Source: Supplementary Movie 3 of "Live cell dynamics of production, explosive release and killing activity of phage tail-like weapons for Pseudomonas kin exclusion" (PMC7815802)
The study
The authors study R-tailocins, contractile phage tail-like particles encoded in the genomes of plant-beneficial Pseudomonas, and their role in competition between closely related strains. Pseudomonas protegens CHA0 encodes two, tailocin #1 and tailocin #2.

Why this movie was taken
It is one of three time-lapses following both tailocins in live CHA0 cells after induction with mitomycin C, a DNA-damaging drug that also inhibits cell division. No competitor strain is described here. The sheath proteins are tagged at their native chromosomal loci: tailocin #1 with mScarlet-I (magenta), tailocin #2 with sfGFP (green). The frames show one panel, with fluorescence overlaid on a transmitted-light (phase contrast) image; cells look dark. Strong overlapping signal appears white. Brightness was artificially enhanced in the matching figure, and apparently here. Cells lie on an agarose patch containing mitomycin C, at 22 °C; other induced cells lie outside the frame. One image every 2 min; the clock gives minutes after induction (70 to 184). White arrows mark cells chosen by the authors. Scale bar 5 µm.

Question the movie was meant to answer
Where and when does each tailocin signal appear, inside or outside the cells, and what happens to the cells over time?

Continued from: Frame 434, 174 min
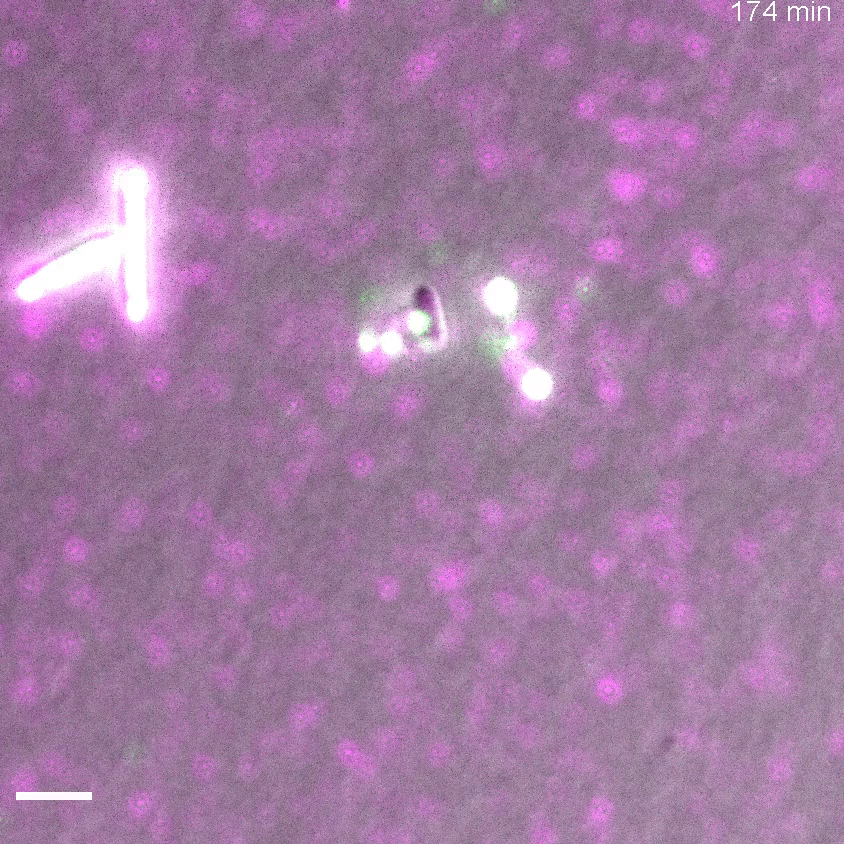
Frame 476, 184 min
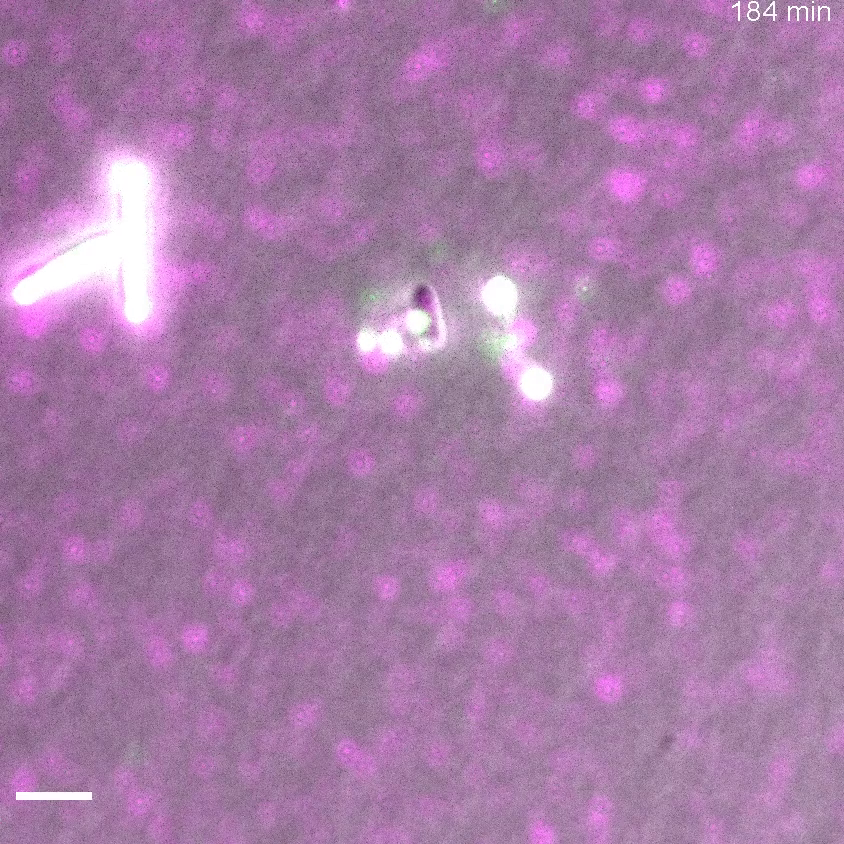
The two distant producers reach the end of the movie still loading sheath protein, with neither lysing. Their saturated signal spreads wider and both lengthen slightly, so their envelopes still hold pressure and synthesis probably continues. The older producer is now more than 80 min past its first signal, against about 50 and 60 min for the cells that burst. The late responder, at about 56 min, has only now entered that range. Holin may be accumulating more slowly in the older cell or may not trigger at all; the movie ends too early to tell.

The tailocin #1 patch beyond the older producer's pole gains little over its surroundings, which slightly favours settled material over continuing leakage. Most released tailocin #1 stays attached, while some spots detach and a similar number settle, so the spot count levels off even as the haze still deepens. A tailocin #2 spot near the producers is visible only at 176 min, consistent with mobile material. The remnants brighten only slightly. The short rod remains unlabelled and outlined, with no sign of lysis; at lower gain, in Supplementary Movie 2, it is phase-dark along its length with a tailocin #2 remnant lying against it. This fits CHA0's known resistance to its own particles (PMC9213528).

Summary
*Pseudomonas protegens* CHA0 builds two tailocins in separate parts of its cytoplasm and releases them when the producer dies. Mitomycin C damages DNA and, judging from related pseudomonads, this lifts repression of the tailocin genes. Six intact, phase-dark rods start at 70 min without distinct sheath foci. Tailocin #1 appears first near the poles of the lone rod (72 min), then in the joined pair (about 80 min), one distant rod (98–102 min) and its neighbour (126–128 min), where a tailocin #2 focus came slightly earlier (122–126 min). In the pair, tailocin #2 gathers beside the septum while tailocin #1 collects at the outer poles. Producers then fill with sheath signal while keeping their outlines and mostly lengthening.

The lone rod bursts between 122 and 124 min, and the pair between 138 and 140 min, probably through holin and endolysin, which are not visible. Tailocin #1 spots scatter across the field, many stay put, and more accumulate afterwards. Compact remnants persist; the pair's are mainly tailocin #2. The two distant producers remain intact and saturated at 184 min. The short rod never shows clear sheath signal of its own.

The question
The movie largely answers this. Tailocin #1 builds inside cells, pole-first in several, for about 50–60 min (78–118 min), then appears outside within 2 min of lysis (124–126 and 140–142 min). Tailocin #2 arises in the same cells: septal foci (86 min), clusters in the lone rod's dark body (102 min) and a separate focus in the late responder (128 min) cannot be halo. Supplementary Movie 2, showing the same pair at lower gain, confirms the separation up to lysis. Saturation hides the ratio here. Tailocin #2 is expelled too (124 min), but few spots disperse. Three of five producing rods lyse and two are unresolved at 184 min. Sheath signal cannot show whether particles are complete or active.

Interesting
1. After lysis, tailocin #1 disperses widely but tailocin #2 stays mostly near debris (126–184 min). In the pair, the lower-gain view shows polar tailocin #1 gone and tailocin #2 retained (140 min). I am fairly sure of the pattern, but tailocin #2 may be scarcer, stickier or aggregated, and dim particles could be missed. Swapping the fluorophores, with unsaturated imaging and electron microscopy of lysates, would test this.

2. Constricted halves empty within the same 2 min, in both the lone rod and the pair (124 and 140 min). Stalled division may leave a shared cytoplasm, so one breach kills both. With only two cases, I am moderately sure of the timing and unsure of the cause. Photobleaching a cytoplasmic protein in one half, plus a membrane dye, would show continuity.

3. Extracellular tailocin #1 keeps rising after 142 min although no cell in view lyses, and remnants brighten too. I am sure of the rise and unsure of the cause: bursts outside the frame, maturing mScarlet-I or a focus change. A wider field and fixed, pre-matured particles imaged alongside would separate these.

4. Commitment varies: the older distant producer stays intact for over 80 min, and the short rod never switches on yet stays phase-dark. Holin level and DNA damage may differ between cells. RecA-response and holin reporters with a viability dye, across many cells, would help.

